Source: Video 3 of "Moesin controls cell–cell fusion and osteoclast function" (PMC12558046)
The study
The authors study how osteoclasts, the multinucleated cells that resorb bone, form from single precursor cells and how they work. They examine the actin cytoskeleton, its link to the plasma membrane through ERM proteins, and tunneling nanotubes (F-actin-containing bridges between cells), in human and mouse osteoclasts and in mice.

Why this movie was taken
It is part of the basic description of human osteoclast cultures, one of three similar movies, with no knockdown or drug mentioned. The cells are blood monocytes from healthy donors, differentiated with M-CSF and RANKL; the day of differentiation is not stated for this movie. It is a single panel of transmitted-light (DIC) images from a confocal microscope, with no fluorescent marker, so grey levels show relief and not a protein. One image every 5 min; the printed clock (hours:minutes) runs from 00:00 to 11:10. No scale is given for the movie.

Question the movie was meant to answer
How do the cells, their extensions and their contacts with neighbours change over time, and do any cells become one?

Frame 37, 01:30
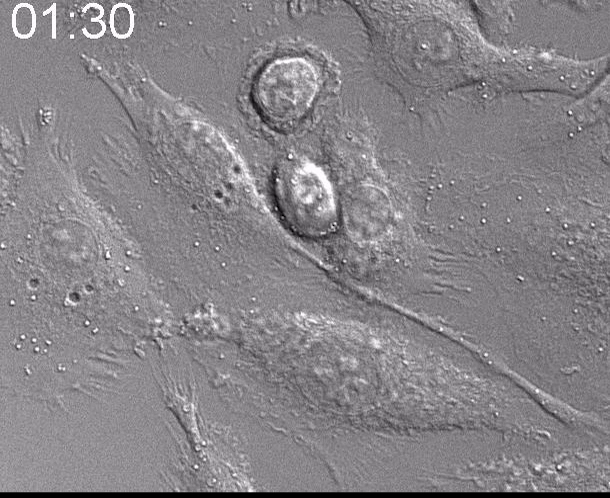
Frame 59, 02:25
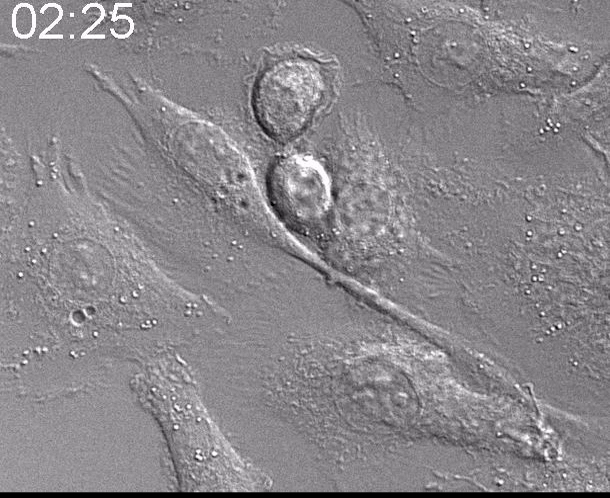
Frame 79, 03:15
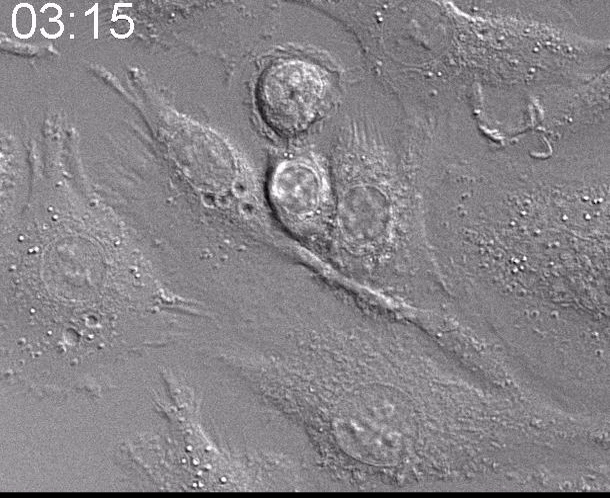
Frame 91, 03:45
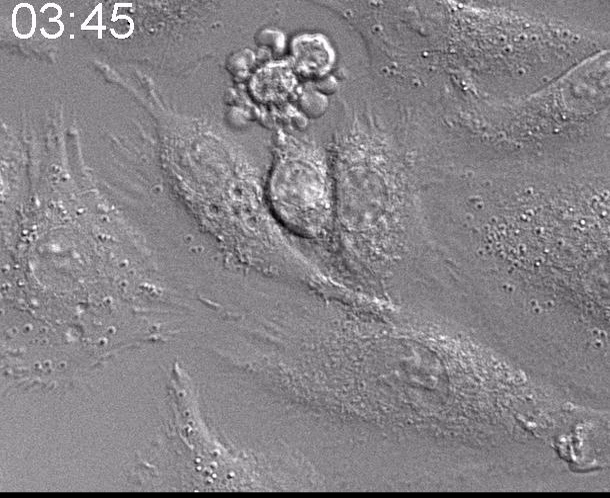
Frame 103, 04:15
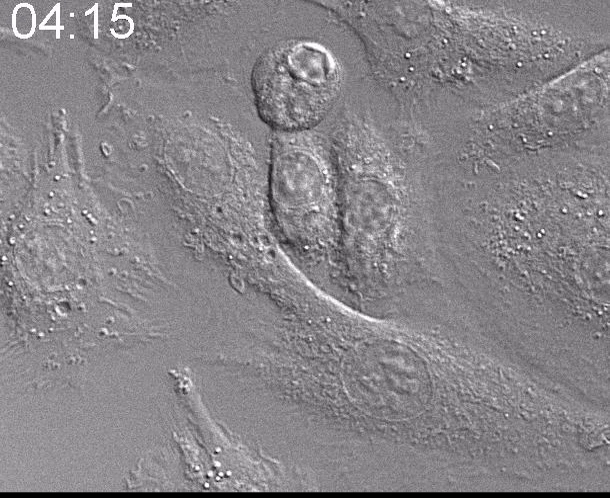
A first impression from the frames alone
A long cell extension lies side-on along its partner, flattens into a granular band, and then becomes a broad neck. Seen: the raised cord lies along the large cell's flank by about 03:00. Its outer half becomes a low granular band by 03:05-03:15 and can't be told from the flank by 03:35-03:40. The remaining fringed tip at 03:45 is replaced within minutes by one smooth neck that is broad and granular by 04:15. Inference: fusion may have started along the side of the process, before the tip was absorbed. That would differ from both a tip-to-cell bridge and a broad body-to-body contact. The band and the later neck could mark two steps, lateral merging and then collapse of the arm. Established knowledge: osteoclast precursors can fuse through extensions or broad contacts. DIC can't show the pore, so covering by the large cell's margin remains possible.

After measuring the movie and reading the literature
Cell arm flattens beside its partner before joining
In one event, a long arm of a bone-eating-cell precursor flattens beside a larger cell and the two later look like one cell, but these unlabelled images cannot show whether membranes merged along the arm or the arm just spread, pulled back or was covered.

Where the membranes first merged cannot be tested here: there is no membrane or content label and one DIC plane. What follows is one event.

An elongated human osteoclast precursor sends a long arm past a larger neighbour. The first reader saw it lie alongside, flatten to a granular band and become a neck, and suggested fusion began along the side.

The sequence is largely there. Outer-arm relief falls from about 28 just before 03:00 to 14 by 03:10, and the raised cord's end moves inward by 50-60 px by 03:30, with a small reversal afterwards. A frayed tip at 03:45 gives way to one smooth contour at 03:50 and a broad granular neck by 04:15.

Two features alter the picture. The outer half had already been getting lower since about 01:40-02:00. And the band does not simply blend into the flank: a smooth valley lies beside it until about 03:20, and a nearly featureless fan separates cord tip from a ruffled granular patch at 03:20-03:35. Only then does the large cell's granular area fill the place. A spreading, partly retracting arm met by a mobile margin would look like this.

The same large cell gives a warning: its contact with the left neighbour looked continuous at 01:30-01:55, then parted, leaving a smooth gap by 02:20. Granular continuity is not evidence of fusion.

Content gives only weak timing. The one reliable vacuole track advances 14 px from 03:00 to 03:50 and 35 px in the next 25 min. By eye the leading vacuole is about 80 px along the former arm by 04:40, which is short of the former tip, so exchange between the cells is not proven. The upper cell starts losing relief by 03:25, before the neck, which speaks mildly for an earlier connection; it reaches background at 04:15-04:35. Final fusion is inferred from a lasting common outline holding two nuclei.

The proposed route repeats in 0 of 2 sister movies. Video 5's arm vanishes before merger over a broad front; Video 4's arms fade along a large cell's margin, with uncertain ownership.

The paper reports fusion within 90 min of TNT-like contact, citing this movie, but Fig. 1E shows the Video 5 event, and Figs. S3 and S4 show fixed cells. Published human time-lapse already lists broad contact, phagocytic cup, tube-tip and from-top fusion; reviews cover long protrusions and extended zipper contacts; touching by extensions before close contact is known. I rate this a variant of known behaviour, with lateral initiation possible but unlikely.

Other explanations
1. Lateral fusion along the arm at about 03:00-03:40, then collapse (about 18%). For: outer relief drops at 03:00 as the large cell flattens (8.2 at 02:55, 6.9 at 03:05, background about 6.2); the smooth valley appears to close from the outer end inward (by eye); upper-cell relief falls from 03:25. Against: smooth fan and ruffled edge at 03:20-03:35; no large content seen to enter then; the large cell regains relief (7.8 at 03:25-03:35). Decisive tests not possible here.

2. Only overlap, with no fusion at any time in this movie (about 12%). For: vacuoles are shown only along the former arm, not past its former tip. Against: lasting common outline and common neck, large nucleus moving up beside the vacuoles.

3. Outer piece of the arm severed or left behind, then merged or taken up, while the cord joined separately (about 10%). For: texture-free gap 03:25-03:35. Against: the fan looks continuous with the cord tip; no free fragment with a complete outline seen.

4. Focus, drift or file artefact (about 2%). Against: background relief constant at 5.9-6.3 and the change is local.

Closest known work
Nearest: PMC6221100 (passages opened). Human CD14+ osteoclast time-lapse classed as broad contact surface 45%, phagocytic cup 43%, tip of tube/filopodium 6.7%, from top 5.2%. Same: human cells, morphological classes. Differs: its tube class is tip fusion. What would be left as new is only an arm making a side-on contact before a neck, in 1 event with no proof of where membranes merged.

PMC7554939 (opened in part): review covering broad lamellipodial contact, filopodia/TNTs, non-filopodial long protrusions (18% in RAW cells), phagocytic cups and zipper-like structures with multiple tight membrane contacts along an extended interface. Both parts of the proposed route are thus known separately.

PMC3349023 (passages opened): cells touch by extensions as if to find a fusion site, then come into close contact. Close to my ordinary reading.

PMC8429379 (passages opened): TNTs before fusion, perhaps aiding partner approach.

PMC5550915 (abstract opening only): zipper-like structure in RAW cells.

Soe 2015 and Takito 2012 seen only as citations; the search for the latter's title did not return it. PMC12558046 is the source.

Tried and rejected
Arm relief as a fusion clock: rejected, the outer segment was declining from 01:40 and spreading also lowers relief. Granular continuity as a fusion sign: rejected by the left-hand contact, which looked merged and parted. Large-cell flattening at 02:55-03:05 as a fusion signal: weak, relief rises again. Vacuoles as proof of content exchange: tracked and rejected as proof; one of three tracks is reliable and none is shown past the former cord tip. My earlier wording that vacuoles rest at the base until 04:15 was wrong. Texture-free mask: useful for the fan, too patchy to trace a seam. Drift and duplicated frames: checked, not the cause. Video 4 as a clean negative control: suggestive only.

